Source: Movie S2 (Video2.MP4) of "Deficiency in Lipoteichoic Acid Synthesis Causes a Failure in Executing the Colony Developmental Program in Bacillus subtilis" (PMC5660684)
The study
The authors ask which genes the soil bacterium Bacillus subtilis needs for the first hours of building a colony on a solid surface. They screened transposon mutants for abnormal colonies and followed young colonies by live microscopy, including a mutant lacking ltaS, which encodes the major enzyme making lipoteichoic acid, a cell envelope polymer.

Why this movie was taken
It is the wild-type reference for the mutant movie. Strain AR16 (PrrnE-gfp) carries intact ltaS and expresses GFP, so the bacteria appear green on black; there is no dead-cell stain. Cells grew on solid LB medium at 37°C and were imaged by confocal laser scanning microscopy every 20 min over 3 h. Single panel, one colony in view. No clock or scale bar is visible in the frames supplied, and the colony's age at the start is not stated.

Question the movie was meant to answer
How do the shape, layout and occupied area of a young wild-type colony change as it grows?

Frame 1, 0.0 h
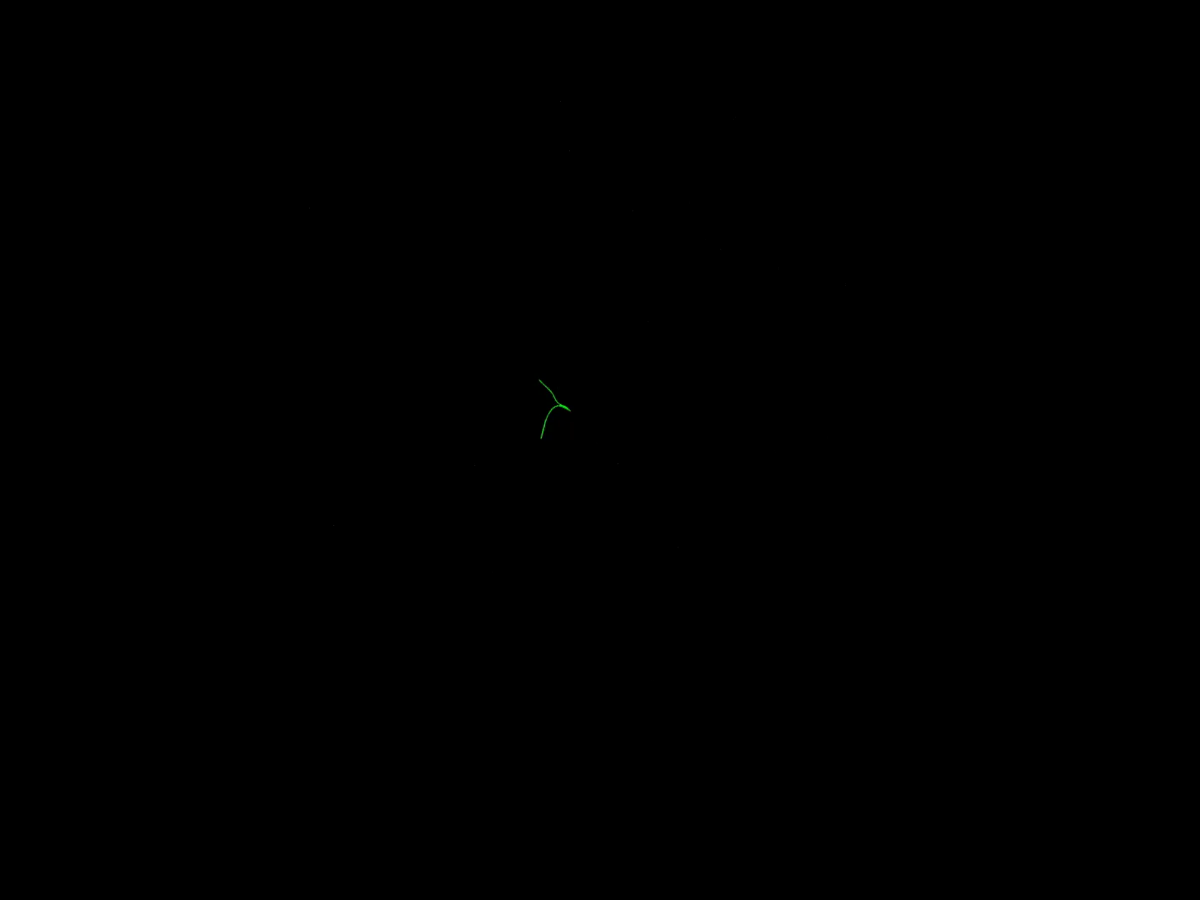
Bacillus subtilis is founding a colony here from a few rod-shaped cells that remain joined end to end. Each rod elongates by inserting new peptidoglycan along its side wall and divides at midcell. In fast-growing B. subtilis, daughters often stay linked until autolysins cut the shared septal wall, so growth produces chains. On agar, friction and adhesion resist a lengthening chain, which can buckle, fold and align with itself. Lipoteichoic acid, anchored in the membrane, is known to influence division, autolysin activity and cation balance in the envelope; this strain keeps its main synthase, LtaS, and so sets the normal pattern of growth and spreading. GFP driven by the ribosomal RNA promoter PrrnE fills the cytoplasm and marks where the cells are.

The colony is still at the chain stage: two slender, curved arms diverge from a short shared segment, with empty agar around them. The stronger GFP signal there probably comes from two chains lying side by side or overlapping, since rods do not normally branch. They could be one folded chain or two broken pieces. The smooth bends suggest that growth has already bent the chains, though deposition could also have curved them. Septa are not resolved, so cells cannot be counted.

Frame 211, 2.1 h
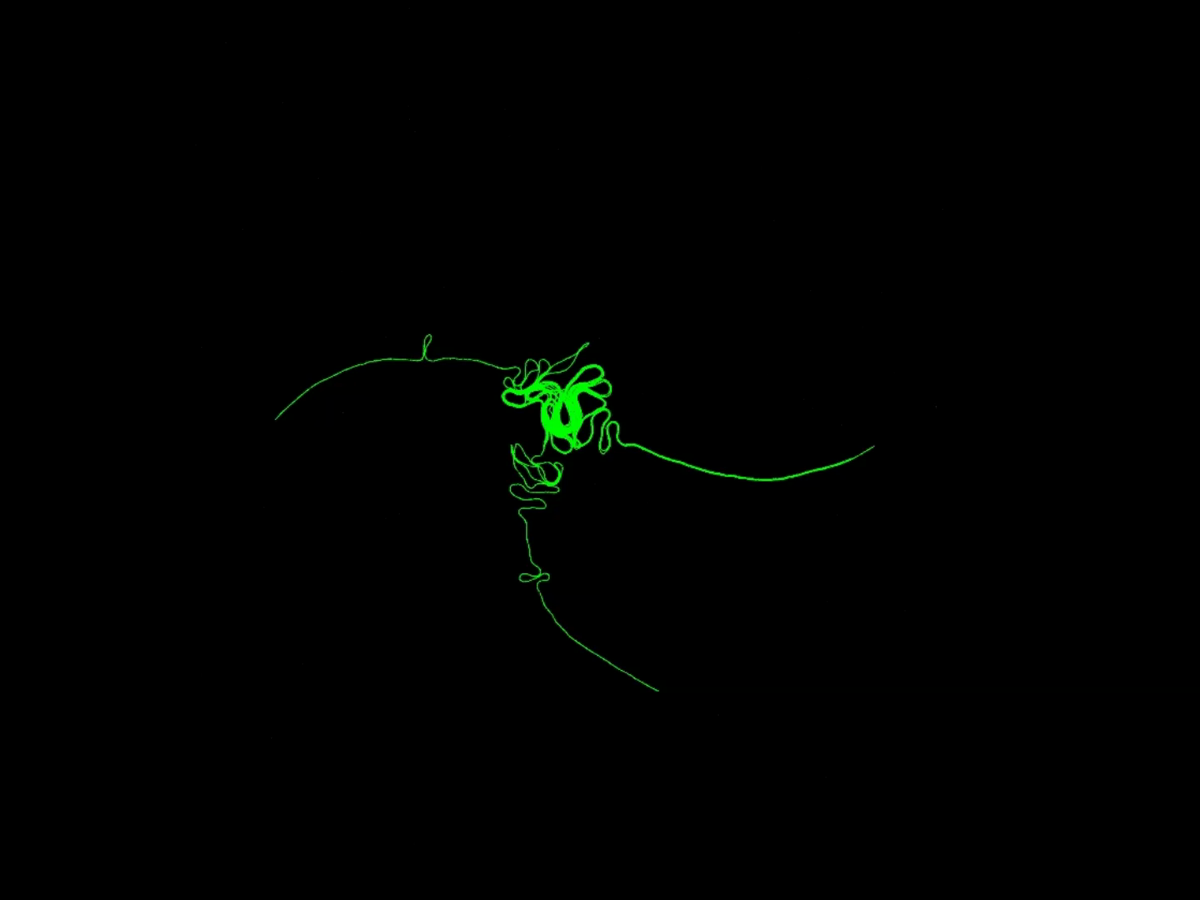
The chains have grown far faster than they could slide outward over the agar, so the surplus length has buckled into loops. Visible chain length has risen at least 25-fold, or nearly five doublings as a minimum because bundled chains count once. The three arms first lengthened smoothly. At 0.9 h one slender chain kinked where the arms meet; by 1.2 h it had looped and the thicker arm had bent beside it, and a second cluster of folds formed along one slender arm by 1.8 h.

Every cell along a chain lengthens, so outer cells are pushed out while drag adds up inward. In other *B. subtilis* chains, uniform friction likewise localises buckling once a critical length is passed (PMC6533293). This probably explains why folding began at the junction and reached isolated points on two arms by 2.1 h, while free ends stayed smooth. Adhesion or capillarity may hold the dense parallel bundles together. No detached cells are visible, so daughters are probably staying joined because autolysins leave most septa uncut.

The thicker arm extends the former shared segment and carries about twice the GFP signal of a slender arm, with a single strand leading at its tip. It is therefore probably two chains of unequal length lying side by side. The colony has gained reach before filling area: bare agar remains between its loops and arms.

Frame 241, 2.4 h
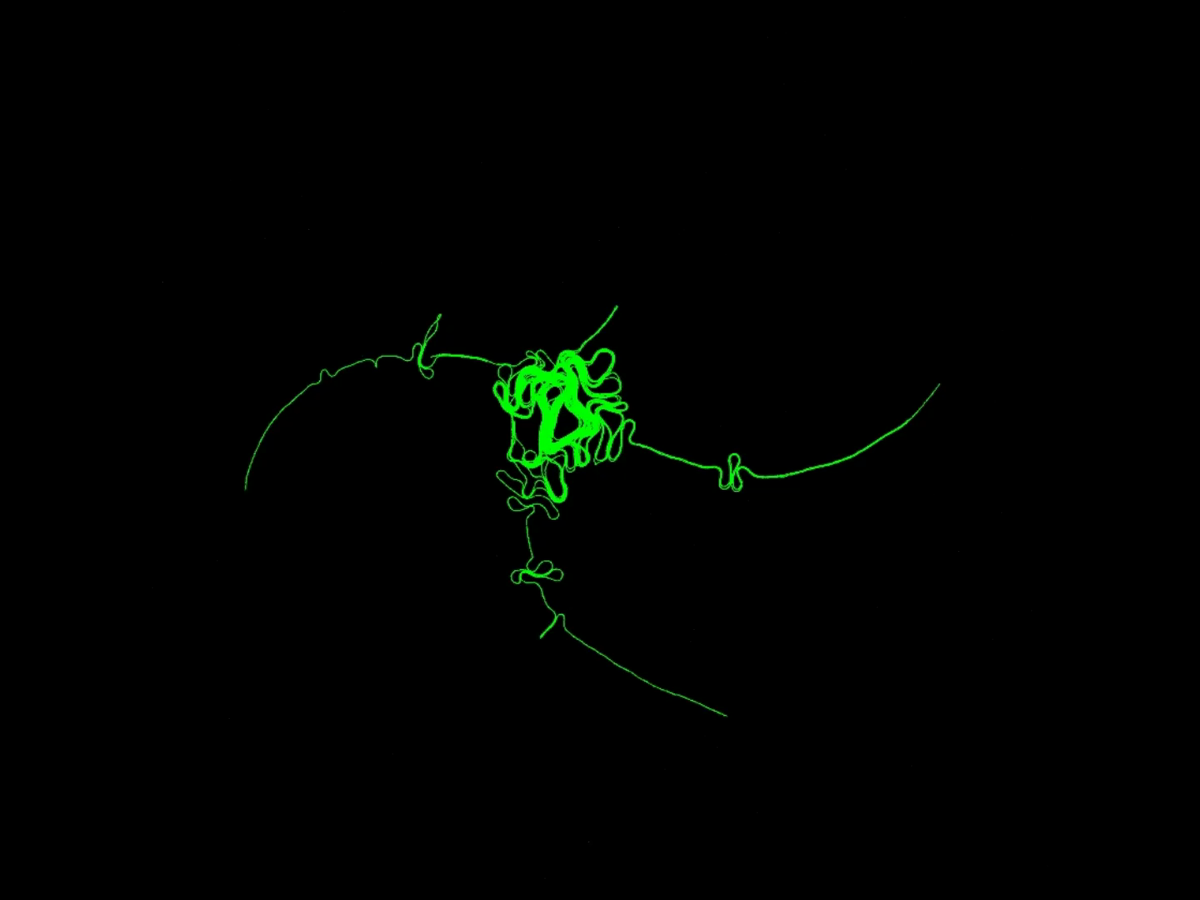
The chains are still lengthening along their whole length, and the arms have become too long for drag to let them slide straight. All three tips advanced, but by much less than the arms would have gained if nearly one doubling in this interval (likely for LB at 37°C) had all gone into reach, so folds took up much of the new length. The thick arm, smooth before, has buckled midway, while the other two gained kinks and enlarged old ones. The stretches nearest the tips stay smooth, as expected if compression builds inward.

The thick arm's new fold shows parallel strands turning together, further support for paired chains. Beside the centre, an open loop has closed into a straight spike, probably a hairpin drawn together by adhesion or capillarity.

The core is broader, with thicker bundles and fresh loops reaching into nearby agar. Its inner gap has widened, perhaps because cells elongating along the surrounding bundles lengthen its rim. Infilling is now catching up with reach.

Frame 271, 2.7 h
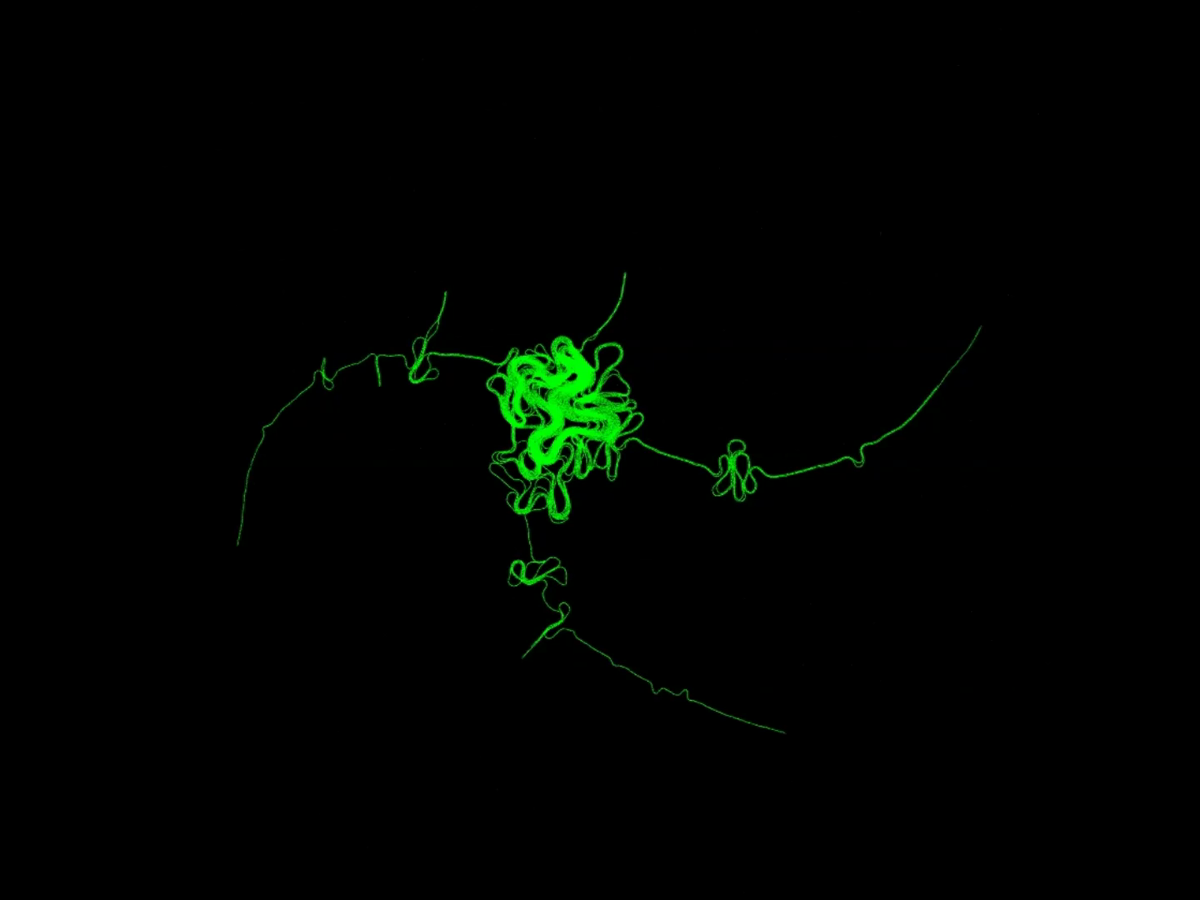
The core now buckles as whole bundles as well as single chains. The bundles bordering the inner gap have bent into broad S-shaped folds and largely closed it, so the earlier widening of that gap was transient. Side-by-side chains probably bend together because adhesion or capillarity couples them, making a stiffer ribbon with wider turns. The core's outline grew only modestly, so much of its new length went into filling internal space; stacking cannot be judged here.

All three arm tips advanced, but the smooth outer stretches have now kinked too. This suggests that the outer segments became long enough for drag to exceed their buckling threshold. Older folds hardly moved and gained loops, most clearly in the thick arm, while the stretches between them and the core barely lengthened. Folds therefore seem to absorb growth from both sides, leaving mainly the outer segments to push the tips. The spike beside the core also lengthened, and strands separating at its base support a hairpin.

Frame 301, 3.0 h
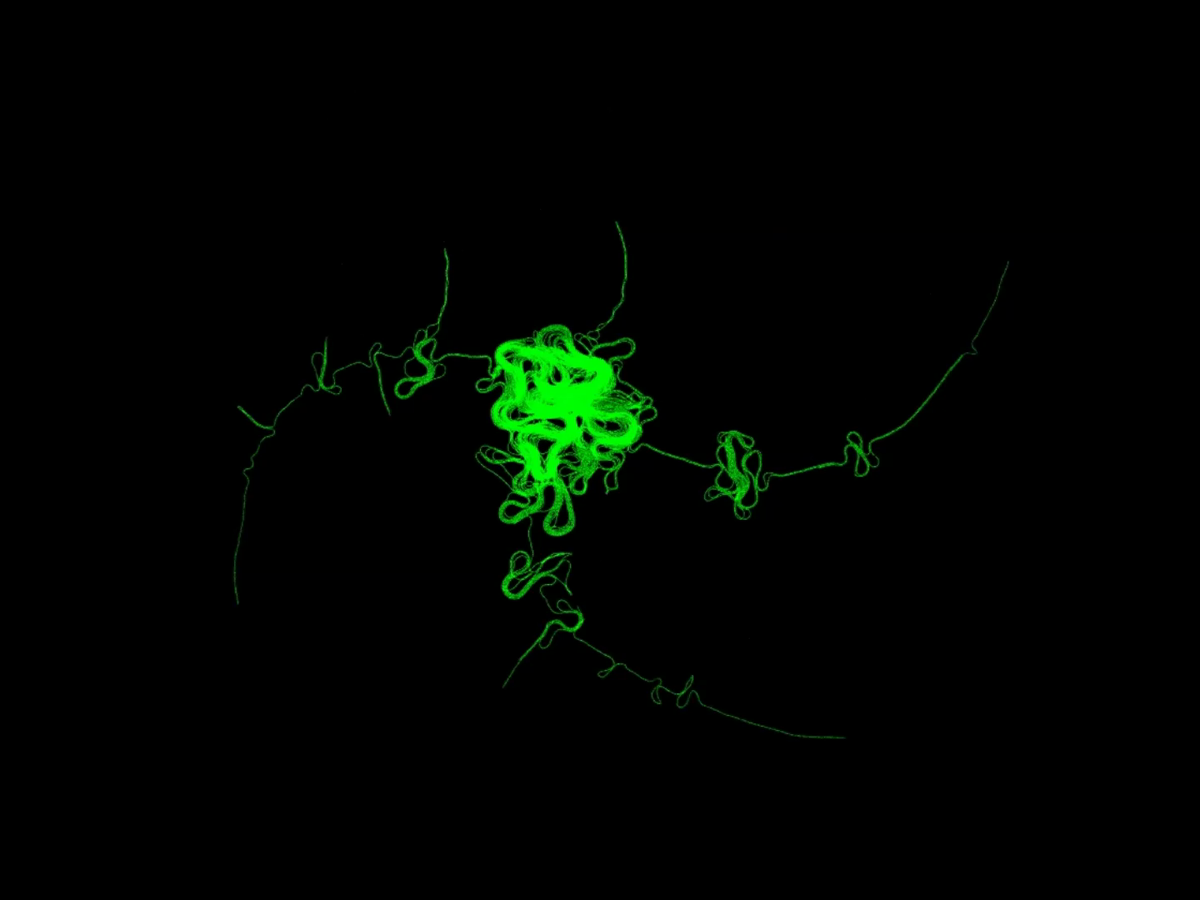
The arms are now repeating the core's history on a smaller scale, because every cell in a chain keeps elongating while the folds trap the new length. Along the thick arm, the older fold has packed its loops into a dense parallel bundle and the outer kink has grown into a loop cluster. A fresh kink has appeared near the still-advancing tip, where the arm passes from paired to single strand; the lone chain is probably more flexible and buckles there. The stretch from core to first fold barely changed, which supports the idea that outer segments drive the tips.

A kink on another arm has become a straight side spike, while older spikes lengthened, so probable hairpins extend sideways into bare agar. The spike beside the core has begun looping at its base, as expected if drag also limits it.

In the core, the S-shaped bundles have collapsed into a broad dense mass, but pockets remain and the outline expanded modestly; saturated GFP hides any stacking. One loop on the lower arm has drawn out two pointed corners, and a thin strand still connects the bundles between them. They therefore look like two new hairpins rather than the ends of a broken chain, and most daughters appear to remain joined.

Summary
*B. subtilis* founded this colony by growing as chains whose daughters stayed joined. Each cell elongates, so length accumulates all along a chain, while drag on the agar probably keeps the inner parts from sliding outward. Surplus length buckles into folds, and neighbouring strands gather into parallel bundles.

At 0.0 h the colony was two slender arms diverging from a short shared segment, which grew into a third arm with about twice the GFP signal, probably two chains side by side. Arms lengthened smoothly until buckling began at their junction (0.9 h); loops built a core there (1.2 to 1.8 h) and folds appeared along the arms (1.8 to 2.1 h). The thick arm buckled midway by 2.4 h. By 2.7 h whole bundles in the core had bent into S-shapes and smooth outer arm stretches had kinked. By 3.0 h the core was a dense mass with small pockets, and the arms carried packed clusters and straight side spikes, probably zipped hairpins. Tips kept advancing throughout, and no clear break was seen.

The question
The movie answers this in relative terms. Shape and layout change from a Y of a few chains, to a radiating, looped network, to a dense folded core with kinked arms and side spikes. Occupied area rose roughly 50-fold from 0.0 to 2.1 h and another 3.4-fold by 3.0 h. Reach came first: chains covered about 20% of the convex area they spanned at 0.0 h, only 6 to 7% at 1.8 h, then about 11% at 3.0 h as folds filled in. From 2.1 to 3.0 h each arm's reach grew 1.3- to 1.5-fold, while the core outline grew about 2.5-fold in area, partly by merging with nearby loops.

Absolute area, cell number and layering cannot be read without a scale, resolved septa or depth, and signal saturates in the core. Eleven images at the stated 20 min spacing would span slightly more than 3 h, so times are approximate. The matching ΔltaS movie shows wavy, loosely bundled strands with no regular Y of three long arms, but one colony of each strain cannot show typical variation.

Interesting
All three arms turn to the same side as they extend (0.9 to 3.0 h), by roughly 90° or more each, and the longer spikes follow; one short new spike bends the other way. The arms of two further wild-type colonies, in the Dronpa movies, turn the same way. Cells may twist as they elongate, as reported for this species (right-handed twist, PMC8561393), and roll against the agar. I am fairly sure of the pattern and unsure of the cause. Score many colonies with image orientation verified, then track rotation with surface beads and alter wall synthesis.

Each tip advanced fastest between 1.5 and 1.8 h, then more slowly and at a nearly steady rate, although the chains kept lengthening. The first jump may partly reflect uneven imaging intervals. Perhaps only a segment below the buckling length pushes each tip. The Dronpa movies agree: over the last recorded step, marked tip cells lengthened outward while the inner end of their segment stayed in place, whereas marked mid-arm cells folded up where they were. I am fairly confident; varying agar friction while tracking marks would test it.

Open loops closed into straight spikes that then extended sideways, opening new ground without free chain ends. Adhesion or capillarity could zip them. I am moderately sure they are hairpins. High-resolution membrane imaging would confirm this, and varying surface wetness or removing matrix genes would separate the forces.

